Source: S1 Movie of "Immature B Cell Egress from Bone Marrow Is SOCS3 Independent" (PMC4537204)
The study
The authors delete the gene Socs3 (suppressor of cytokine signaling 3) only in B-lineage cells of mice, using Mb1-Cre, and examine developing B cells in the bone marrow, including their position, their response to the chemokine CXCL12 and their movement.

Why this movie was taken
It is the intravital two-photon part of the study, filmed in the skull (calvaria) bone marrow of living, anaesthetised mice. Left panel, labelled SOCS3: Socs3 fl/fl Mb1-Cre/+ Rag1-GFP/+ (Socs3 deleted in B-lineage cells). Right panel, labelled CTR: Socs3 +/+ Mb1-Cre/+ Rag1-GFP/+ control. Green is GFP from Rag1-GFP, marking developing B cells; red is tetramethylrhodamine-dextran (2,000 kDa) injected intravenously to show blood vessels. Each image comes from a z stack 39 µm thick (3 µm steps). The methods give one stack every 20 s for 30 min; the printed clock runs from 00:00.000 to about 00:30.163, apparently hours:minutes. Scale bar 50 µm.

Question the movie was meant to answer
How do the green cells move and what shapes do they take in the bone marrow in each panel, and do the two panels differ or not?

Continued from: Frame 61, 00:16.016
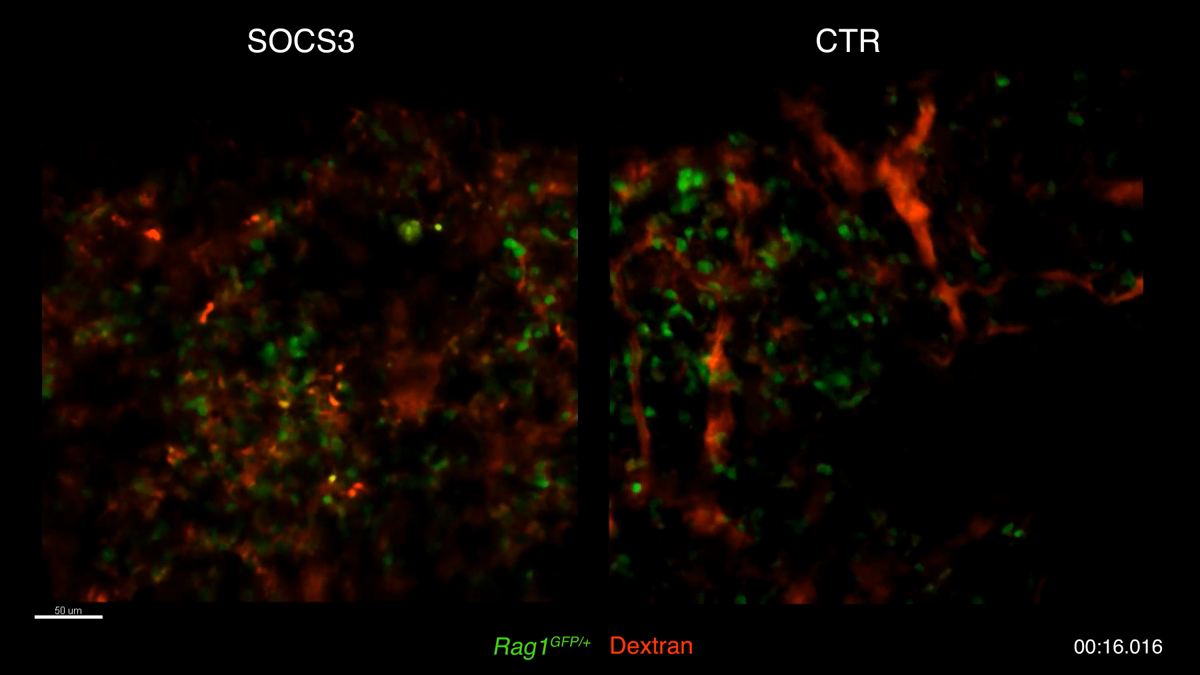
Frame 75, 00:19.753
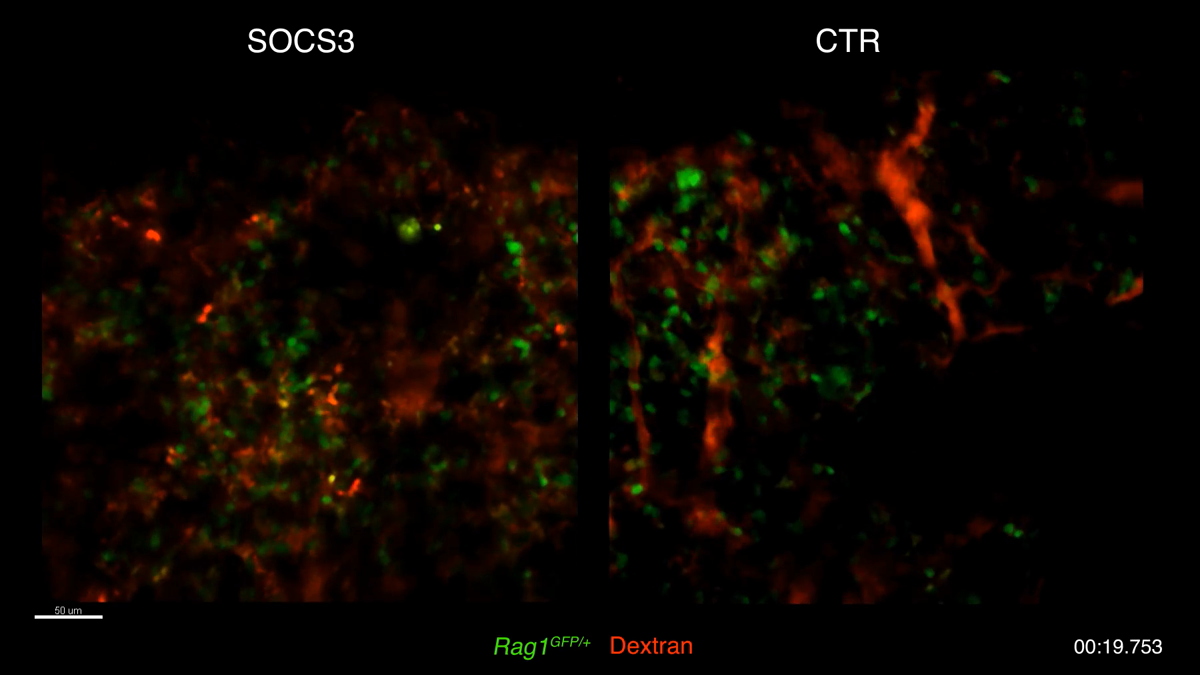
Most B-cell precursors stay resident in both animals, but individual cells travel. In the control, a GFP cell between the main group and the forked vessel moves about 14 µm in 3.7 minutes. In the Socs3-deleted marrow, a bright cell appears beside the vessel-rich region late in the interval and begins to move. The large control body keeps its bright upper pair and dimmer lower lobe. The rod-like profile at the group's lower edge, about 25 µm long, lasts throughout before weakening, and is probably one or two elongated cells held along stroma.

In the forked control sinusoid, a dextran-free hole about 9 µm wide holds its place against the wall for about a minute, then disappears. A leukocyte briefly held at the endothelium and then released would explain this, though its identity is unknown. One arm of the fork and the transverse sinusoid later lose dextran together while nearby GFP cells stay unchanged, so cell-rich blood in connected branches is a likelier cause than a depth shift.

At the mutant's vessel-rich margin, the joined pair of cells shortens into a more compact profile as a third touches it. Movement is thus mixed in both animals, with no motility difference evident.

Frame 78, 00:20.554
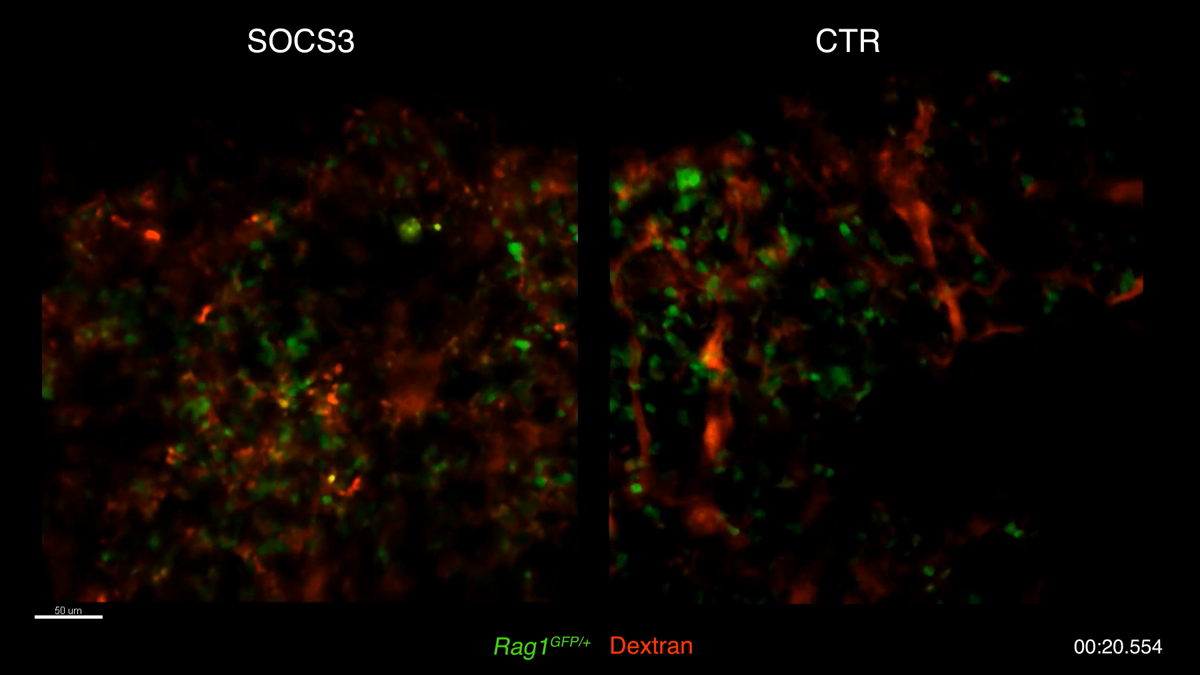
Blood in the control sinusoids is redistributing faster than the B-cell precursors around it are moving. The forked vessel loses dextran progressively: its already faded arm dims further, then the other arm and the wide upper trunk become dim and patchy, the trunk losing more than half its signal, and the segment below dims less. The transverse sinusoid is still low. The GFP cells beside these vessels keep their positions and outlines, so cell-rich blood spreading through a connected set of branches is a likelier cause than a depth shift, though a local tilt affecting only the vessels is not excluded. In the vertical sinusoid, by contrast, the upper dextran segment brightens into a compact wedge, so the two vessel systems are changing independently.

The large GFP cluster also holds its place, consistent with anchorage outside the flow. In the Socs3-deleted marrow, the central cluster is almost unchanged and marginal cells alter only slightly in outline, while the bright cell that has begun to travel beside the vessel-rich region advances 2 to 3 µm. Over these 48 s, most precursors in both animals are essentially stationary.

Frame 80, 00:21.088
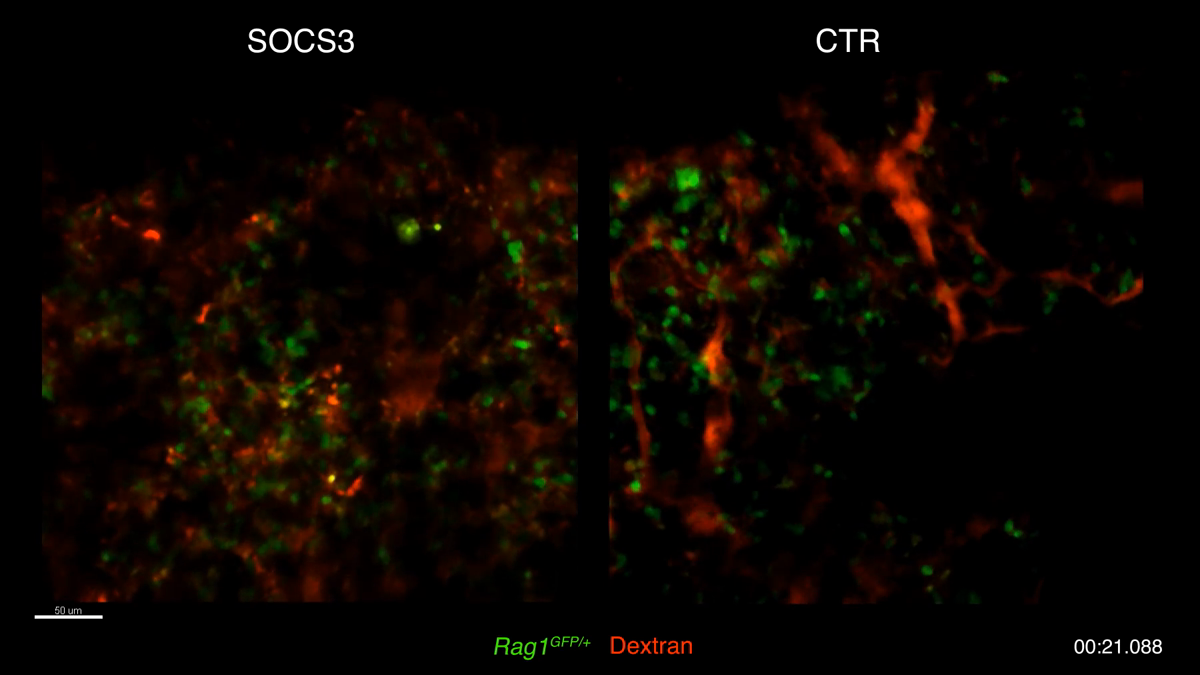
Plasma returns to the control's forked sinusoid and its branches while the B-cell precursors around them stay put. Within about 20 s, the upper trunk and both arms regain full dextran signal, and the transverse sinusoid, interrupted at the start, recovers at the same step and is continuous again. The GFP cells lying beside these vessels do not change as the dextran comes back. Recovery of connected branches alone, with cells and the separate vertical sinusoid little affected, fits cell-rich blood clearing from that system better than the marrow moving back into the imaged depth. The cause upstream is not visible.

The large GFP cluster holds its place, and an elongated precursor beside the fork shortens a little without leaving, perhaps by retracting or as touching cells rearrange. In the Socs3-deleted marrow, the central cluster and most marginal cells are nearly unchanged, although the bright travelling cell moves on by about 3 µm. Half a minute of near-stillness in most cells of both animals fits residence in stromal niches, but says little about a motility difference.

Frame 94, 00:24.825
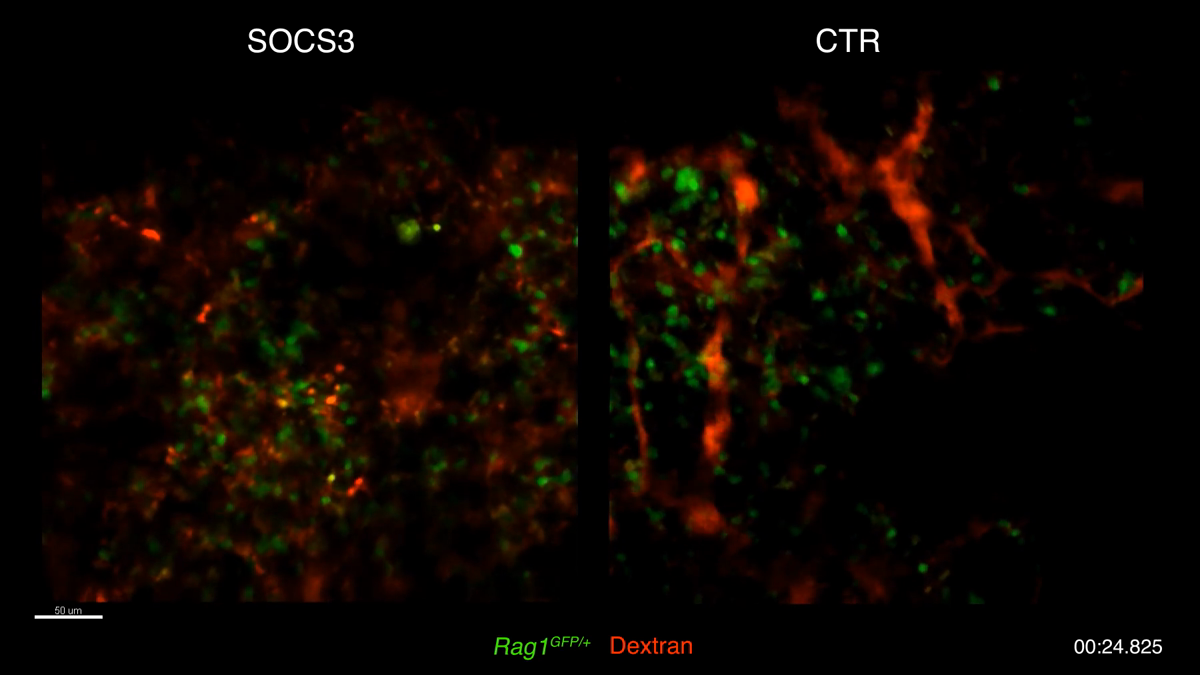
The clearest precursor movement in these 3.7 minutes is in the Socs3-deleted marrow, where a bright GFP cell travels about 17 µm past dextran-containing structures, some 5 µm/min, rounding and stretching as it goes. Other small B-lineage cells are also motile in mouse marrow, including the calvaria (PMC5735140). At the vessel-rich margin, the joined cells become a single compact profile almost in place; they probably overlap in depth now, as two cells had come together there. The central cluster holds.

Most control precursors stay resident. The one at the base of the narrow vessel dims gradually while shifting about 8 µm, probably crawling and changing depth. The large GFP cluster keeps its size.

The control's blood filling changes twice. The transverse sinusoid fades and recovers while the forked arm beside it does not. Then, in the last 20 s, a sinusoid beside the GFP cluster, until then hazy, becomes a bright dextran-filled bulb with a stem running to the junction. The arched vessel, both segments of the vertical sinusoid and a spot across the cluster brighten too. GFP cells among them do not change, so plasma entering a connected set of vessels is likelier than a depth shift.

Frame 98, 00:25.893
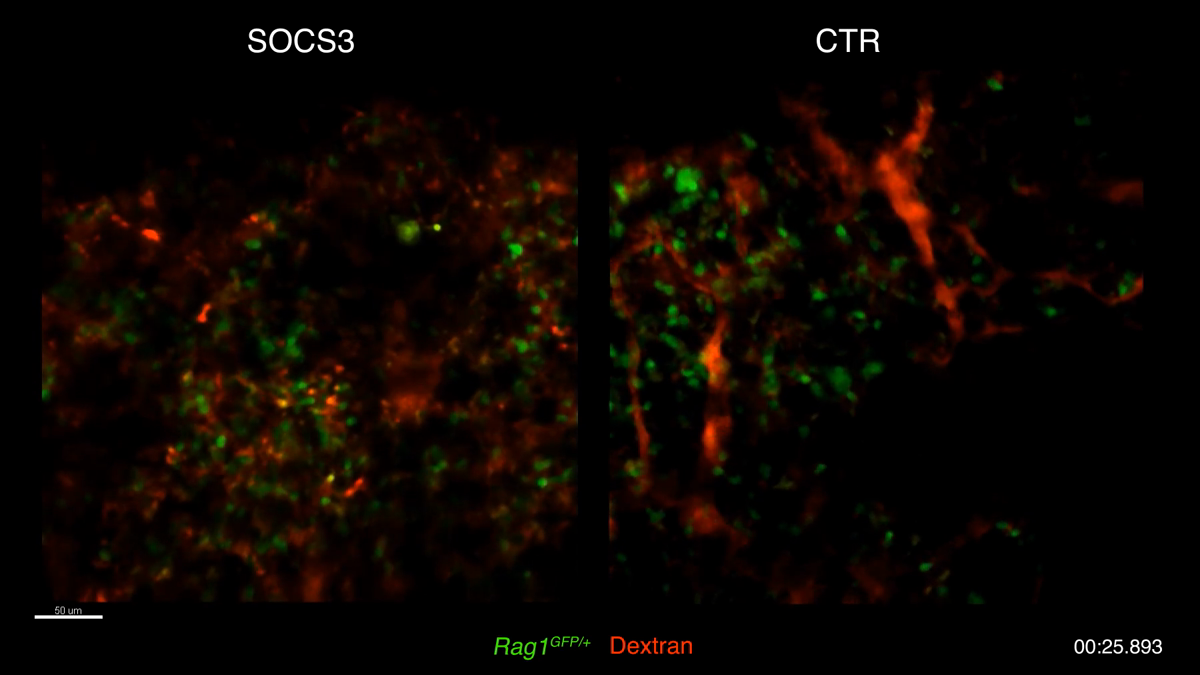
The dextran-filled bulb beside the control's large GFP cluster was a brief event in the blood. It falls back to a dim haze with a thin strand within about 16 s and stays that way. The isolated dextran spot across the cluster, the arched vessel and the lower segment of the vertical sinusoid dim at the same step. The GFP cells between them keep their outlines and brightness, so a short pulse of plasma through connected sinusoids explains this better than the marrow moving in and out of the imaged depth. The lower vertical segment then recovers within about 16 s, showing that filling remains unsteady. In other calvarial marrow, large vessels can carry slowly flowing cells (PMC5343427), which would displace plasma in this uneven way.

Control precursors mostly keep their places, including elongated ones beside the vertical vessel, consistent with attachment to stroma outside the lumen. In the Socs3-deleted marrow, the central cells barely change, and the bright rounded cell at the vessel-rich margin becomes slightly irregular in place, perhaps by protruding. Most of both populations remain essentially stationary over this minute.

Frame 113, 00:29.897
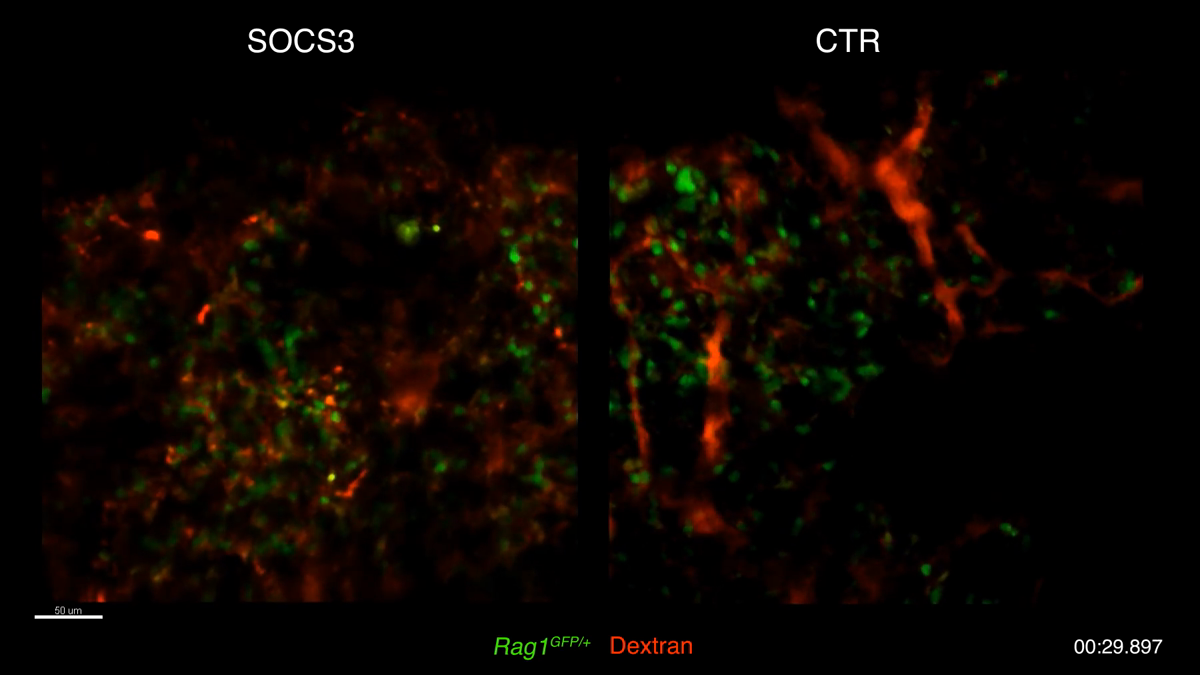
B-cell precursors in both animals mostly end the recording as they spent it, reshaping within small territories. At the vessel-rich margin of the Socs3-deleted marrow, the bright rounded GFP cell lengthens over about two minutes, then shortens beside a small neighbour. It was probably extending while anchored, although two touching cells could look similar. The brightest central profiles also become more elongated toward the end, so mutant precursors are not simply fixed and round. In the control, a compact GFP patch at the group's edge opens into a hooked arc, probably through protrusion or rearranging neighbours.

Plasma in the control's vertical sinusoid first develops gaps around its upper wedge, then forms a narrow column toward the junction, while the lower segment becomes notched. Passing blood cells could cause this as adjacent precursors stay put.

Across nearly 30 minutes, most followed cells stayed within about a cell diameter, while roughly a fifth in each animal moved more than 10 µm and a few moved about 20 to 28 µm. Median steps were also alike, about 1.6 µm over three minutes. One field per genotype cannot exclude subtle effects, and this movie does not test CXCL12 responsiveness.

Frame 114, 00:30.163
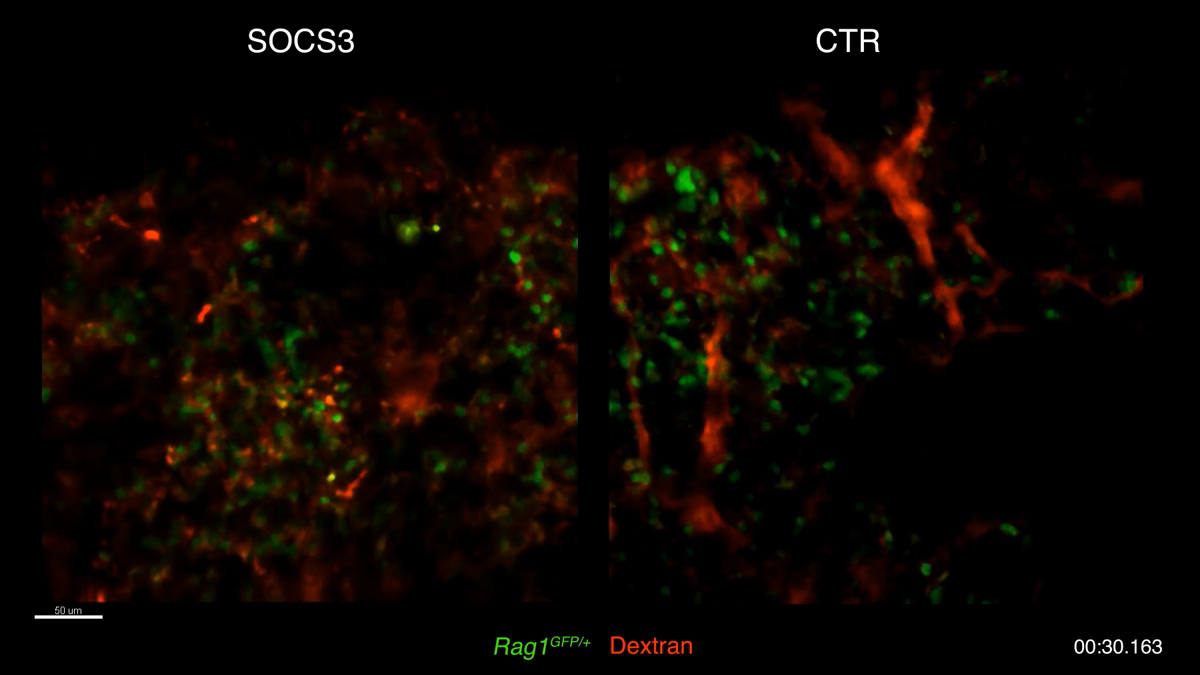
B-cell precursors in both animals stay in place over these last 16 s or so, with only small changes in outline. The control's large GFP cluster and the hooked arc at the group's edge look nearly the same. In the Socs3-deleted marrow, the bright cell at the vessel-rich margin draws in the faint extension left from its earlier lengthening and ends more compact, which fits a retracting process. Several overlapping central cells shift slightly in outline and brightness, too little to call travel.

Plasma in the control's vertical sinusoid drops slightly in both dextran-filled segments: the upper one narrows, while the lower one loses its sharp notch and becomes broader but dimmer. The narrow vessel dims with them while the forked vessel stays steady, so blood cells displacing plasma within this connected system are a likely cause. GFP cells against the wall do not follow, consistent with anchorage outside the flow.

So brief an interval fits slow crawling and stable adhesion, but cannot compare motility, and the absence of a clear genotype difference stands.

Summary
Skull marrow holds B-cell precursors, marked by Rag1-GFP, outside thin-walled sinusoids. In other work, stromal CXCL12 and integrin adhesion retain them, and SOCS3 limits cytokine signalling and promotes degradation of focal adhesion kinase (PMC4092859). Here most precursors in both animals stayed within about a cell diameter for 30 minutes while changing outline and contacts, and a minority in each crawled further. The control's large GFP body went from elongated (00:00) to two-lobed (06:24), gained a second bright unit (16:01) and stayed a clump to the end, best explained by several cells rearranging. In the Socs3-deleted marrow, the central group persisted, two precursors crawled more than 20 µm near the vessel-rich side, and rounded cells at that margin joined, separated and joined again (streak at 16:01). Plasma filling changed repeatedly in the control's vertical sinusoid and, separately, in its forked and transverse vessels, as just before 21:05. Neighbouring precursors did not change with it, so shifting blood content is likelier than movement in depth.

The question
Most precursors in both panels move locally, and take rounded, elongated, bent, arced or paired shapes. After correcting for tissue drift (about 7 µm in the control, 3 µm in the mutant), median displacement over three minutes was about 1.6 µm in both. Some 18% of followed mutant cells and 23% of control cells moved more than 10 µm, and a few reached 20 to 28 µm at up to about 5 µm/min. Outlines were slightly longer in the control (median length-to-width 1.5 against 1.4), but its cells are better separated. I see no convincing genotype difference. Comparing 00:00, 16:01 and 30:10 shows both populations persisting in the same regions; 06:24, 16:01 and 21:05 show the range of shapes. The movie describes behaviour but cannot establish equality: mutant cells are dimmer and crowded, depth is flattened, many identities are lost between frames, and each panel shows one field. CXCL12 responsiveness was not tested.

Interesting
1. In the control, GFP cells clump tightly, a second bright unit joins the upper part by 16:01, and the clump persists to 30:10. It could be a clonal pro-B or pre-B cluster, or a shared stromal niche. I am fairly confident it is multicellular, but not about its origin. Multicolour lineage labelling with stromal and stage markers would test this.

2. Dextran filling fluctuates within tens of seconds, together among the forked and transverse vessels and separately among those around the vertical sinusoid. A bulb beside the GFP cluster filled only briefly at 24:49, and a dextran-free hole sat against the forked vessel's wall before 19:45. Cell-rich and plasma-rich blood may alternate in connected sinusoids, with leukocytes briefly held. Confidence is moderate, since a tilt confined to vessels is not excluded. Labelled blood cells and faster volumes would decide.

3. In the Socs3-deleted marrow, a bright dextran-positive body below the central group looks like paired spots at 16:01, curved at 21:05 and a longer oblique streak at 30:10. It could be a dextran-laden macrophage extending, or a changing small vessel. Confidence is low. A macrophage reporter with an endothelial label would decide, and more control fields would show whether it is genotype-related.

